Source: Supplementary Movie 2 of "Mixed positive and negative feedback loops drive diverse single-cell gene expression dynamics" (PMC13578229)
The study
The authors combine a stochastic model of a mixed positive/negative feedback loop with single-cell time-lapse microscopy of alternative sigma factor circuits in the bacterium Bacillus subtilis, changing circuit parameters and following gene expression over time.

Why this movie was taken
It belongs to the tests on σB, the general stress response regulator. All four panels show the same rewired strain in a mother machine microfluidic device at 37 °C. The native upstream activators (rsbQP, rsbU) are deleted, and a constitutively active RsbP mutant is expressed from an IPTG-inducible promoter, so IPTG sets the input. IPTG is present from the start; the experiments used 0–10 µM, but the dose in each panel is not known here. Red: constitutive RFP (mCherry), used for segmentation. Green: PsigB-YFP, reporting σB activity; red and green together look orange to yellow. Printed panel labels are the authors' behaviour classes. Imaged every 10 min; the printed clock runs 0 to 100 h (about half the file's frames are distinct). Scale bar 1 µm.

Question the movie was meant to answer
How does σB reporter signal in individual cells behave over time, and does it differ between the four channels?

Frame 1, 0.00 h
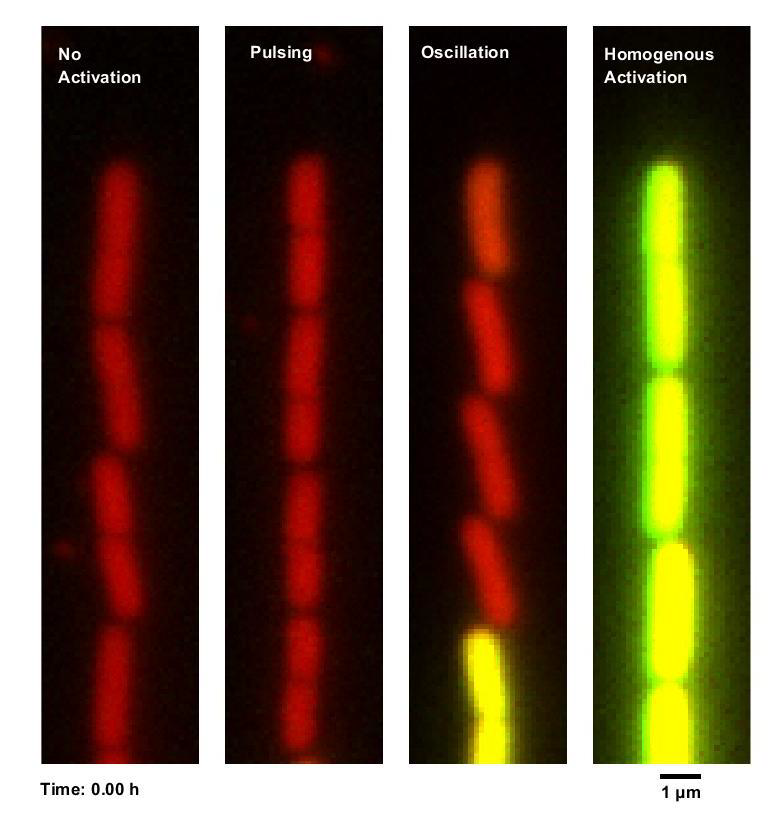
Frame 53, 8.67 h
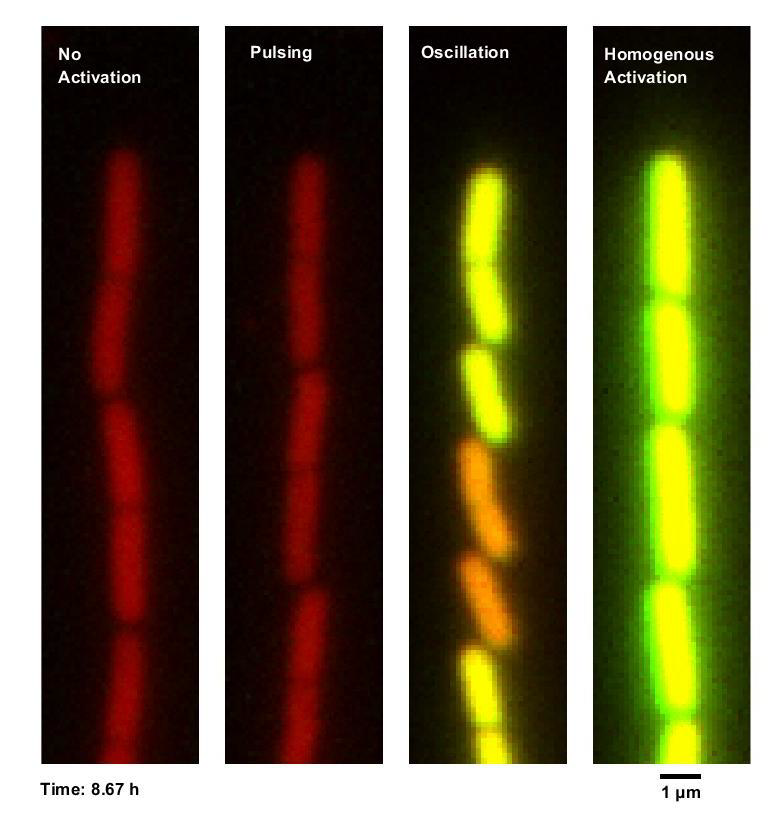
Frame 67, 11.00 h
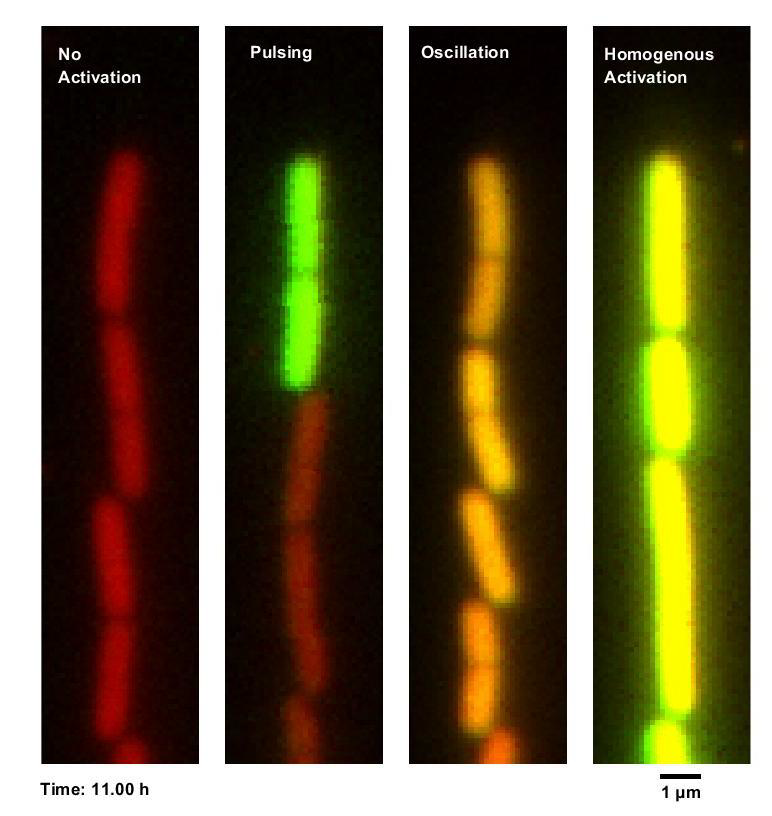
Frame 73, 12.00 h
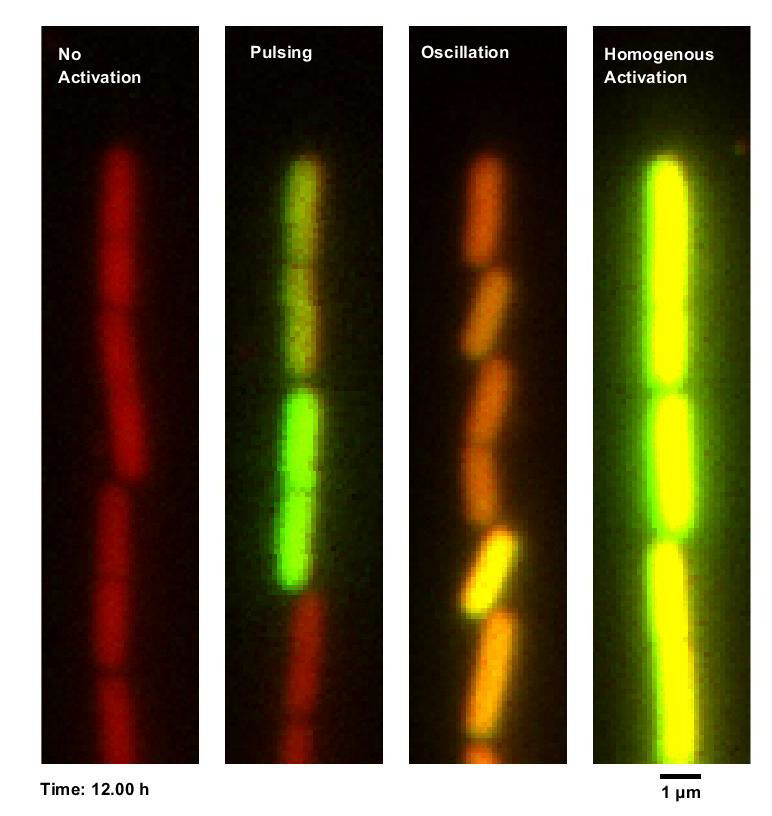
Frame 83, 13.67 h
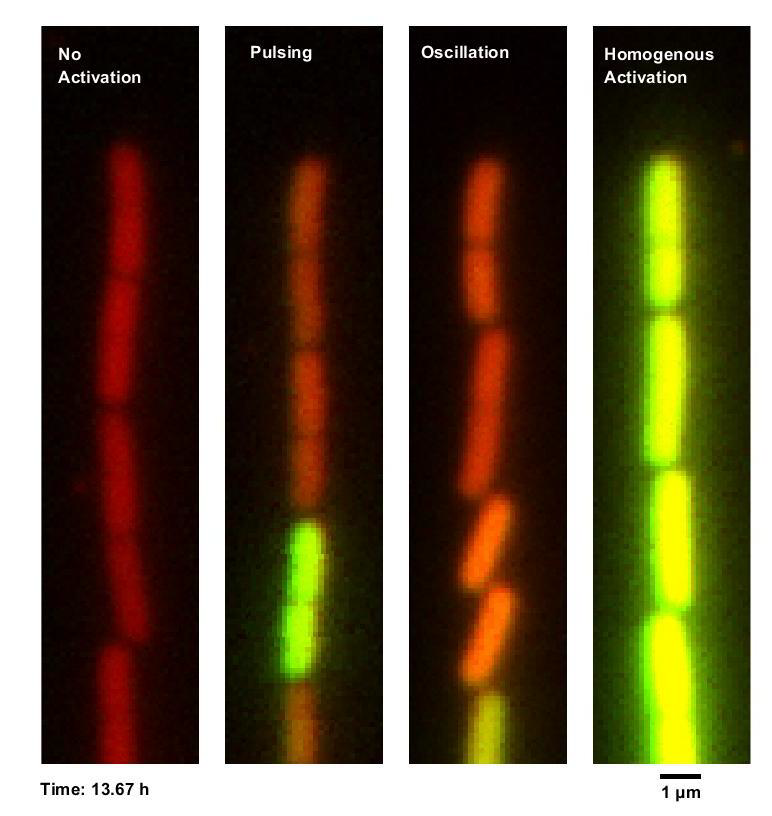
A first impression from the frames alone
Elongation slows in step with σB state, both between lineages and within one oscillating family. Shown: always-on cells elongate at roughly 0.3 per h, against about 0.7 per h in the silent and pulsing lineages. The oscillating family slows when its mother is strongly on (about 1.6-fold in 1.7-2 h at 15-17 and 52-54 h) and speeds up when she is low. The within-family change is hard to explain by a fixed channel difference. Established: slower growth concentrates stable proteins. Inference: σB output may cost growth, and slow growth may prolong the on state, adding positive feedback beyond operon autoactivation. Direction is unresolved.

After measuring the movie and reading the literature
Bacteria grow slower when stress regulator switches on
In one family of soil bacteria whose general stress regulator was rewired to switch on and off without applied stress, cells grew about a third more slowly around nearly every switch-on, but the movie cannot show whether the regulator slows growth or slow growth helps to switch it on.

The cause cannot be decided from this movie. There is no sigB-null strain, one family per inducer dose, and 20-min sampling against an 18-min reporter maturation. The ordering test I could run is split: growth dips before the first visible YFP rise in 6 of 14 onsets, in the same interval in 6, after it in 2.

The association itself is solid in the one oscillating family. Tracking every visible septum for 100 h, I compared neighbouring cells that share channel, medium and frame. The dimmer neighbour grew faster in 87 of 104 pairs, by 0.20 per h on average (block-bootstrap 0.17-0.24), and in 82 of 98 pairs when the mother was left out. This argues against channel, position, tilt and end-of-channel artefacts; an unsaturated halo signal argues against clipping. In the mother, growth was lower after onset than before in 13 of 14 onsets, falling from about 0.7 to 0.47-0.49 per h, a median 1.37-fold. Recovery varied from 1.0 to 5.7 h, so it does not neatly follow the end of each pulse.

Between panels the silent and pulsing mothers elongated at 0.72-0.73, the oscillating one at 0.57 and the always-on one at 0.36 per h, matched by septum counts. With one lineage each, dose and channel are not separated. Slowing in the pulsing panel is mild (0.70 to 0.61).

I think it about even that sigma-B activity is the main cause. Slow growth coming first, or fluctuations of the RsbP mutant driving both, remain live: two onsets have a growth lead of two intervals, and 4 of 18 slow episodes show no detected YFP rise. Dilution alone cannot make the pulses, predicting a 1.7-fold YFP range against 6.4 observed. Extra positive feedback is plausible, since a published model gives larger pulses at lower dilution, but untested here. Bright sigma-V cells in Movie 1 did not slow, a weak argument against reporter burden.

The paper fixes dilution, and its four supplementary data figures for this strain plot only YFP; I found no growth analysis in text or review file, and main Fig. 7 was readable only by legend. The idea is established for E. coli RpoS pulses, and average slowing on sigma-B activation under stress is reported in B. subtilis. What is left is a neighbour-controlled, pulse-aligned example without applied stress: a new case of a known kind.

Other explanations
1. Growth slows first and helps trigger or inflate sigma-B (about 25%). For: dip precedes visible YFP in 6 of 14 onsets, by two intervals in 2; 14 of 18 slow episodes have a YFP rise nearby. Against: dilution alone is too small; silent and pulsing mothers show brief 1-h dips (minimum 0.48, 0.54) mostly without pulses, but at lower input and rarely as deep.
2. Common cause, such as RsbP mutant fluctuation or toxicity (15-20%). For: no sigB-null control; dose could explain the panel ranking. Neither neighbour differences nor constant IPTG excludes cell-specific RsbP noise.
3. Artefact from saturation, tilt, position or top edge (<5%). Against: interior-only pairs 82 of 98, both pair orders, septum counts, unsaturated halo.
4. Reporter burden or phototoxicity (about 5%). Against: bright sigma-V reporter cells do not slow, display scales not comparable; an abstract reports YFP excitation largely harmless in B. subtilis (not opened).
5. Pure dilution of a constantly made reporter (<2%).

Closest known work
NEAREST: PMC6297224 (opened), E. coli RoSpulses i.e. RpoS: mother-machine pulses with slow growth, negative cross-correlation near zero lag, mutual-inhibition model, deletion and overexpression tests. Same phenomenon and stronger causal evidence. Differs: other organism and sigma factor, native pulsing rather than synthetic input.
NEAREST FOR THIS REGULATOR: PMC5542698 (opened), B. subtilis sigma-B in microfluidics: activation under stress generally slowed growth (S6 Fig, averaged division-time traces under ethanol), expected from metabolic burden; low stress did not strongly affect growth. Differs: stressor present, population average; no per-pulse growth alignment in the passages read.
PMC8765406 (opened): Listeria rsbX mutant slower at 23 C but similar to wild type at 37 C; the sigB rsbX mutant is not slowed.
PMC5207722 (opened): sigma-B model in which lower dilution raises pulse amplitude.
PMC10431680 (opened): sigma-B pulsing model with constant dilution.
PMC7031267, PMC10900884, PMC7522486: opened by keyword, no matching single-cell growth analysis found. PMC10601692: abstract opening only. PMC6070344 not available.
LEFT AS NEW: same-frame neighbour and pulse-aligned slowing in one stress-free, rewired sigma-B family.

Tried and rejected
Position, pair order, tilt and top edge: interior-only pairs keep the effect (82 of 98). Pseudoreplication: 3-h block bootstrap keeps it. Saturation: halo agrees. Chance alignment: shift and random-alignment nulls rejected, though the random null does not condition on a YFP minimum, which favours fast growth beforehand. Dilution-only YFP: too small. Per-onset lead-lag: ambiguous. My earlier statement that growth recovers while YFP is still high is withdrawn as a rule: recovery time varies, and 11 of 14 remain below baseline 2.7 h after onset. First pass on Movie 1 included a false trap, replaced by a check, whose 20 dim 10x-strain cells are dubious (panel border in the crop).

